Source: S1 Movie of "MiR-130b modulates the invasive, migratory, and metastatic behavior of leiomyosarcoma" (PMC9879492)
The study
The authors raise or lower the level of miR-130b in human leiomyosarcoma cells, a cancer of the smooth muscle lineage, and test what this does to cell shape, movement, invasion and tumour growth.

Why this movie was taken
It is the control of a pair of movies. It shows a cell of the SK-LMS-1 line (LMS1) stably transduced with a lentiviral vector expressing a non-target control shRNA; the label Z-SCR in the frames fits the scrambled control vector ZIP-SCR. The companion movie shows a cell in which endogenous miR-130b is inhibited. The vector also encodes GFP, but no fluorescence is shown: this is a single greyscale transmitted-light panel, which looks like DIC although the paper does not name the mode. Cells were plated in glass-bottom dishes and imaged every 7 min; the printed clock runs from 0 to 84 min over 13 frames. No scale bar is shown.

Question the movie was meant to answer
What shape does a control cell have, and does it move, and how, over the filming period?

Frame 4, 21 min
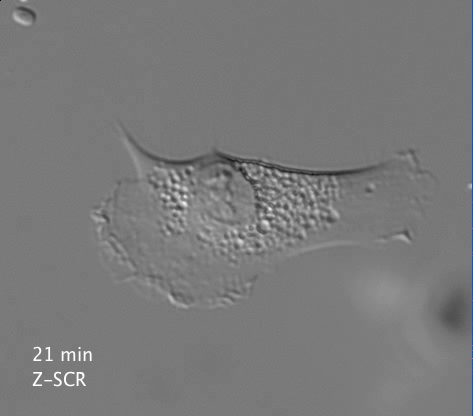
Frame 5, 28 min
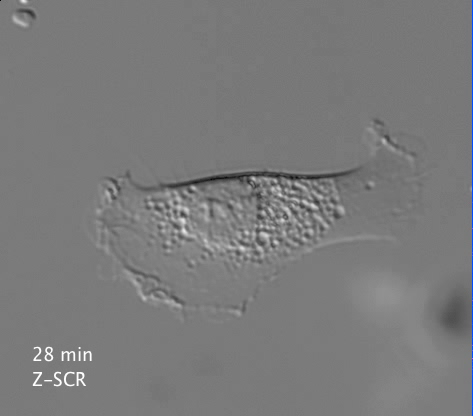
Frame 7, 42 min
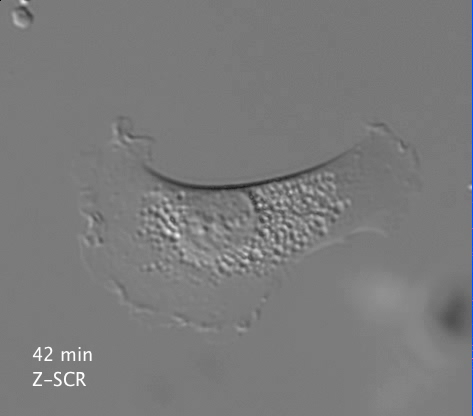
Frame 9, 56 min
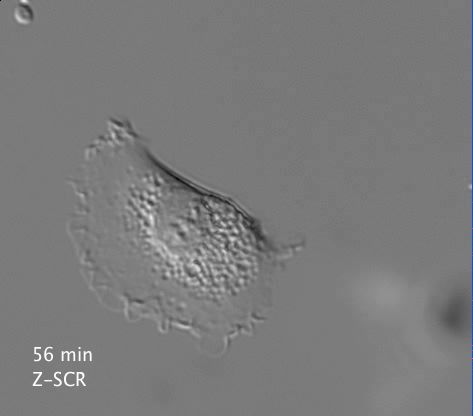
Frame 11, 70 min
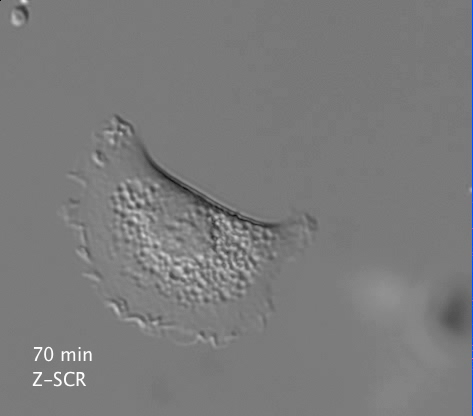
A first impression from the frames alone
The re-spreading corner returns to almost exactly the spot where the abandoned tail was anchored, and stays there. The tail tip holds one place on the glass from 0 to 21 min. By 28 min the corner has retracted by more than half a nuclear diameter. By 42 min its new ruffled tip is back at the old anchor, within a small fraction of a nuclear diameter by eye, and it stays close to that place to 84 min, even while the opposite lobe collapses. The stationary out-of-focus object nearby argues against stage drift. The earlier notes describe this only as rearward spreading. The cell may be reusing a footprint: a retraction fibre left attached (a faint strand points into the vacated area at 28 min), residual integrin or deposited matrix could guide actin assembly back to the old site. Other work shows that cells can re-spread along retraction fibres and respond to matrix they have deposited. Here the mechanism is inferred, and one return in one cell could be coincidence.

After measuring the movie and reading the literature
Cell corner returns to its abandoned tail spot
In one filmed sarcoma cell, a corner pulled back from its attachment point by nearly the width of the nucleus, returned to almost the same spot within 14 minutes and stayed near it to the end of the film; most corners the cell gave up were not revisited, and what brought this one back is untested.

The cause of this return cannot be tested here: there is no adhesion or matrix label, one cell, and 7-min sampling. What can be tested is whether the corner returned, and it did.

The tail tip stays within about 6 px of one point for 21 min. By 28 min the corner has withdrawn 57 px, close to a nuclear diameter. At 42 min a ruffling tip is back 4.7 px from the old anchor, and it remains 1.5-7 px from it to 84 min. Three segmentation thresholds agree; a fourth, too permissive, failed. Allowing for movement of two reference objects, the miss is at most about 8 px. The shape is not restored: a slender tail becomes a broad lamella, with 48% of the corner outside the old footprint by 84 min. Only how far the tip reaches is conserved.

Is return a habit of this cell? Of seven corners from which the edge withdrew by more than 20 px, two were revisited within 8 px and five were not. The second revisit, at the upper right, followed one frame of collapse and the lobe was later lost. So this is an occasional event.

The evidence for prepared ground is mixed. The two returns are the longest advances in the movie, 51 and 37 px in 7 min; none of 23 advances onto fresh glass exceeds 22 px. Yet the other eight advances onto old ground are ordinary and the medians do not differ. The strand at 28 min is a real retraction fibre, but its line misses the anchor by about 17 px and nothing is detectable there while the spot is vacant; compression could hide a remnant. A random tip would land within 7 px about 2-3% of the time under a simple null chosen afterwards. Staying put adds little, since ends of a tensed concave edge tend to be pinned and another corner is also fairly stable.

The source paper's stills of this cell skip the retracted stage, and its passages on movement mention only directional, lamellipodial migration. The companion cell offers no comparable event.

Re-spreading along a cell's own retraction fibre, with focal adhesions rebuilt on the retained integrin, is published (PMC10920918), as are matrix footprints (PMC8257581). What remains new is one measured landing. Footprint reuse and chance with corner pinning are about equally likely. Paxillin and beta5 integrin imaged every few seconds, with landing error scored over many corners, would decide.

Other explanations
1. Chance plus ordinary corner pinning, about 40%. A tip landing at random in the accessible sector (135 degrees, radius 60-75 px) falls within 5 px with probability 0.012-0.018, 7 px 0.023-0.033, 10 px 0.048-0.058, but the null was chosen after seeing the data, and the event was picked from many. 2 of 7 corners revisited is not tested against a null. The 42-min stay is not independent evidence: the right corner of f9-13, not a return, also stays within about 16 x 19 px.
2. Cell-intrinsic geometry (same reach of the same lamella from a little-moved body), about 15%. For: by f13 the top edge is a flat line at y about 110, wider than the old tip. Against: the tip stays while the opposite lobe collapses and the body shifts, f8-9.
3. Drift or frame handling, <3%: two references bound it at about 8 px.
4. A thin, invisible sheet or fibre never left, a few percent: no edge is seen in f5-6, but compression could hide it.

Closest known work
Nearest: PMC10920918 (opened). A migrating cell re-spreads across its own still-attached retraction fibre and paxillin is loaded on the persisting beta5 integrin scaffold within 30 min. Same: re-occupying own vacated ground on this time scale. Differs: molecular proof there, none here. Left as new: only the measured landing accuracy of one corner tip in one leiomyosarcoma cell.
PMC8257581 (opened): cells deposit fibronectin/laminin footprints and tend to turn back at the edge of visited ground. Differs: whole-cell tracks over hours.
PMC7614879 (opened): daughters re-spread along retraction fibres into the mother's footprint. Differs: mitosis.
PMC10431708 (opened): tracks left by fibroblasts guide cancer cells. Differs: another cell's tracks.
PMC4167701 (opened): small lamellipodial cycles (about 1.2 um) near filopodial adhesions. Differs: scale.

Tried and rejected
Drift as the cause: residual miss at most about 8 px. Registration on empty background was uninformative (noise locking). Returning as this cell's general habit: 2 of 7 abandoned corners. Strand as a direct guide: misses by 17 px. Remnant visible at the anchor: none above background. Old ground generally re-covered faster: medians 13 and 14 px. Long stay as separate evidence: another corner is also fairly stable. Threshold 1.0 segmentation failed. Bottom edge cut at y=330 in the first segmentation; advances there dropped. S2 as control: no tail cycle.

